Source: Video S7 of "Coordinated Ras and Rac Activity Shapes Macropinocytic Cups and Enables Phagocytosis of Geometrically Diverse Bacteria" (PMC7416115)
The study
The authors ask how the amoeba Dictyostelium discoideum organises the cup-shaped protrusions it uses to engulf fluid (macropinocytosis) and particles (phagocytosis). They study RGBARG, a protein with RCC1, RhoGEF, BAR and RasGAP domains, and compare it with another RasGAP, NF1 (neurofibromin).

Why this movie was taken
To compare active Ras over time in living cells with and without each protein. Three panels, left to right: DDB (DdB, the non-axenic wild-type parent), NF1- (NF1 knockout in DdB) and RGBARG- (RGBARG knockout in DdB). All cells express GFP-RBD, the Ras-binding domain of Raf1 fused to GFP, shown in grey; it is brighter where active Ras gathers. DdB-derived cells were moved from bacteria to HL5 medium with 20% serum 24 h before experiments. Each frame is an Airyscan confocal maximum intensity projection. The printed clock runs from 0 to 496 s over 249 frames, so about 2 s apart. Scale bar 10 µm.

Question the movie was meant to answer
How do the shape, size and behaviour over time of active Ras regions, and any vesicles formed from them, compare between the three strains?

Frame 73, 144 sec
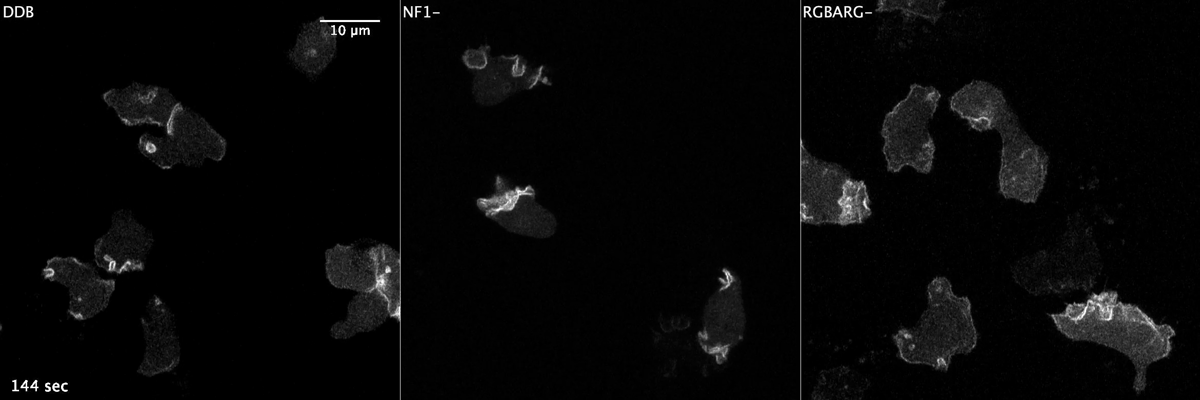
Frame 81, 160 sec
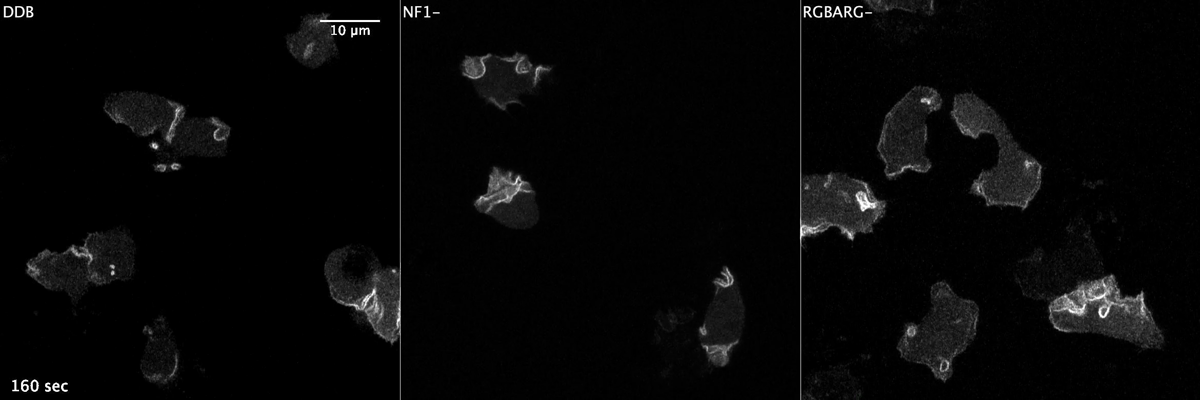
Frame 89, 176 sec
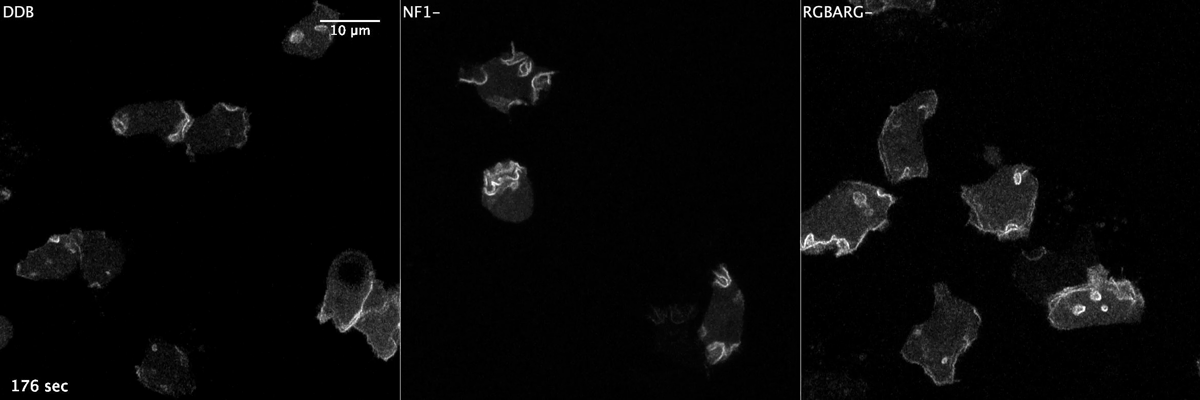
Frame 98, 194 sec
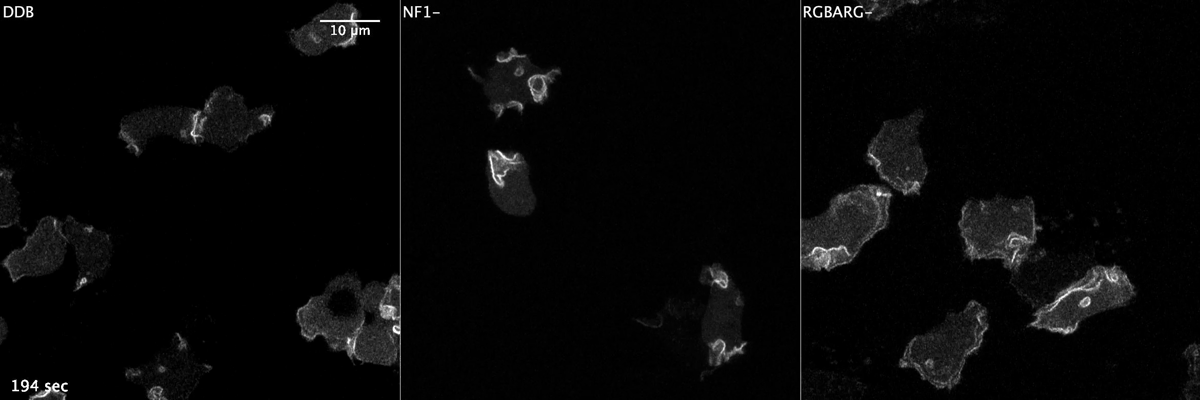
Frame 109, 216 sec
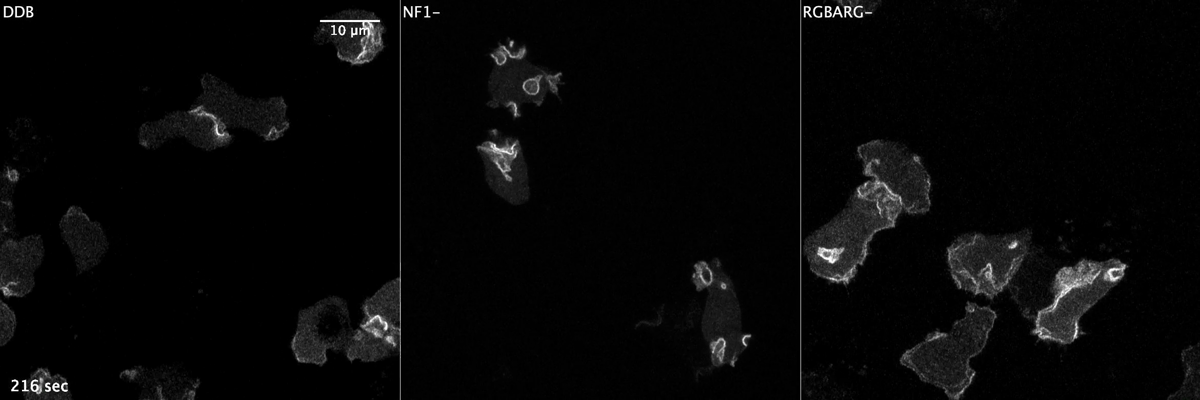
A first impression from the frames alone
Rings lose active Ras in two ways: dimming at nearly constant width, or collapsing to a bright knot before going dark. Seen: the upper NF1- cell's ~3 µm ring dims in place, and the middle NF1- cell's ~2.5 µm ring fades without first becoming a bright spot. Small DdB and RGBARG- rings instead contract within 10-20 s to a compact spot that stays bright, then vanish. Inference: these may be different events. Dimming at constant width fits a sealed vesicle on which RasGAPs switch Ras off. Shrinkage to a bright knot fits membrane with Ras still active being crumpled, as when a cup collapses, spits its fluid back out, or a vesicle is crushed by its actin coat. If so, counting all rings as macropinosomes overstates uptake in the strains with small rings. Small size could also cause the difference, because a small ring blurs into a spot sooner.

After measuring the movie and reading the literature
Ras-marked rings shrink or dim in every strain
Of 50 hand-picked rings of active Ras in three amoeba strains, 12 kept their width while fading, 24 shrank clearly and 14 were in between, and neither strain nor starting size measurably predicted which.

When a Dictyostelium cell closes a drinking cup, the new vesicle's membrane still carries active Ras, seen as a ring of GFP-RBD. The first reader proposed that rings end in two ways: large NF1- rings dim at constant width, while small DdB and RGBARG- rings collapse to a bright knot, perhaps failed cups spitting out fluid.

The test that would decide this, a fluid marker with depth, cannot be run here. What can be measured is shape and brightness.

Of 50 usable hand-picked rings, 12 kept at least 0.8 of their width when their signal had halved, 24 fell below 0.6, and 14 lay between. Of the 24, 15 kept a bright rim. Both endings occur in all three strains. Synthetic dimming rings keep their fitted width, so shrinkage is not a fitting error.

Neither starting width (rho=0.03) nor strain (p=0.27; size-matched p=0.54) predicts the outcome, and there is no second peak. Against my reading, NF1- rings shrank less often (6 of 18, against 8 of 14 in DdB and 10 of 18 in RGBARG-; p=0.11 for NF1- against the rest). That leans the first reader's way, and this sample could miss a modest difference: it was picked by eye, is not aligned to closure, treats rings from the same cell as independent, and lost six RGBARG- rings to failed or doubtful fits. About half the shrinking tracks also ended by a tracker rule.

I followed six shrinking rings to their end by eye. Three finish inside the cell outline, including an RGBARG- ring that first separates from the ruffle base. One, the left RGBARG- example, opens into a bar reaching the cell edge and looks unsealed. Two DdB rings are unresolved; one of them outlasts the stated time. A bright knot is therefore not by itself evidence of a failed cup, but some failed cups are likely.

The best account is a continuum: pockets shrink by varying amounts before Ras is lost. Its cause is untested, and pockets on the upper or lower face cannot be excluded in maximum projections.

Fig. 3A and Fig. S2G of the source paper, both opened, show completed vesicles and diameters at closure, without following them afterwards. The nearest paper opened, PMC7614961, already describes abortive constriction and tethers with a PIP3 probe, and PMC10806400 gives a median 12 s life of Ras on vesicles. What is left as new is the paired width and brightness description. The claim that ring counts overstate uptake in small-ring strains is not supported.

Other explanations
1. Two separate classes, sealed-and-switched-off versus collapsed-and-spat-out (20% as a clean dichotomy). FOR: clear extremes; the left RGBARG- knot reopened (1 of 6); abortive constriction is published (PMC7614961). AGAINST: 14 of 50 intermediate and no second mode (limited power); 3 of 6 knots end inside the outline. 
2. Small size alone, blur turning small rings into spots (10%). FOR: final knots are near the resolution limit. AGAINST: starting width does not predict outcome (rho 0.03, p=0.85); rings starting at 2.08, 2.37 (RGBARG-) and 2.24 µm (NF1-) fell below half width. 
3. Artefact of focus, bleaching, clipping or tracking (15%). FOR: maximum projection, clipped pixels in some knots, tracks ended by jumps. AGAINST: neighbouring membrane stays bright while rings fade, synthetic rings are recovered, and the 31 little-clipped rings also show no strain difference (p=0.63). 
4. Cell-wide Ras loss in the middle NF1- cell: by f140-142 both rings and surface patches are gone and cytosol looks brighter (1 cell, by eye, not measured). The two rings halve about 12 s apart, which speaks against strict synchrony.

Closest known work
Nearest: PMC7614961 (opened in passages), light-sheet PIP3 and F-actin in Ax2 and DdB. Same: cups fail by fading or by 'abortive closure in which the cup constricts but does not close'; new macropinosomes stay tethered 10 s or more. Differs: PIP3 not Ras; no width-brightness path after closure in the passages read. 
PMC10806400 (opened in passages): active Ras probe stays on internalised macropinosomes for median 12.0 s (9.2-15.9, n=37) in AX2. Same probe; gives time, not shape. 
PMC7416115 (source, opened): size at closure. 
Seen only as search results, not opened: PMC4374526, PMC8355319, PMC8590015, PMC6304743 (its abstract mentions macropinosome shrinkage during processing). 
Left as new: only the paired width and Ras-brightness description of 50 rings in DdB, NF1- and RGBARG- cells.

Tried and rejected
Automatic hole detection gave 327 tracks, mostly ruffle folds, so rings were picked by eye from montages. First fits ran past the end of rings and jumped to neighbours; refitted with stop rules. Dropped from 58: upper NF1- ring and RGBARG- 154 (tracks too short), DdB 34 and RGBARG- 268 (never halved), RGBARG- 184, 209, 219 (half-time 0), RGBARG- 287 (uncertain). Six of these eight are RGBARG-, so that strain's sample is the most filtered. The correlation of width and brightness ratios (-0.57) is partly forced by reading both at half signal and is not used. Starts at closure, fluid content and depth could not be tested. Video S6 was too slow.

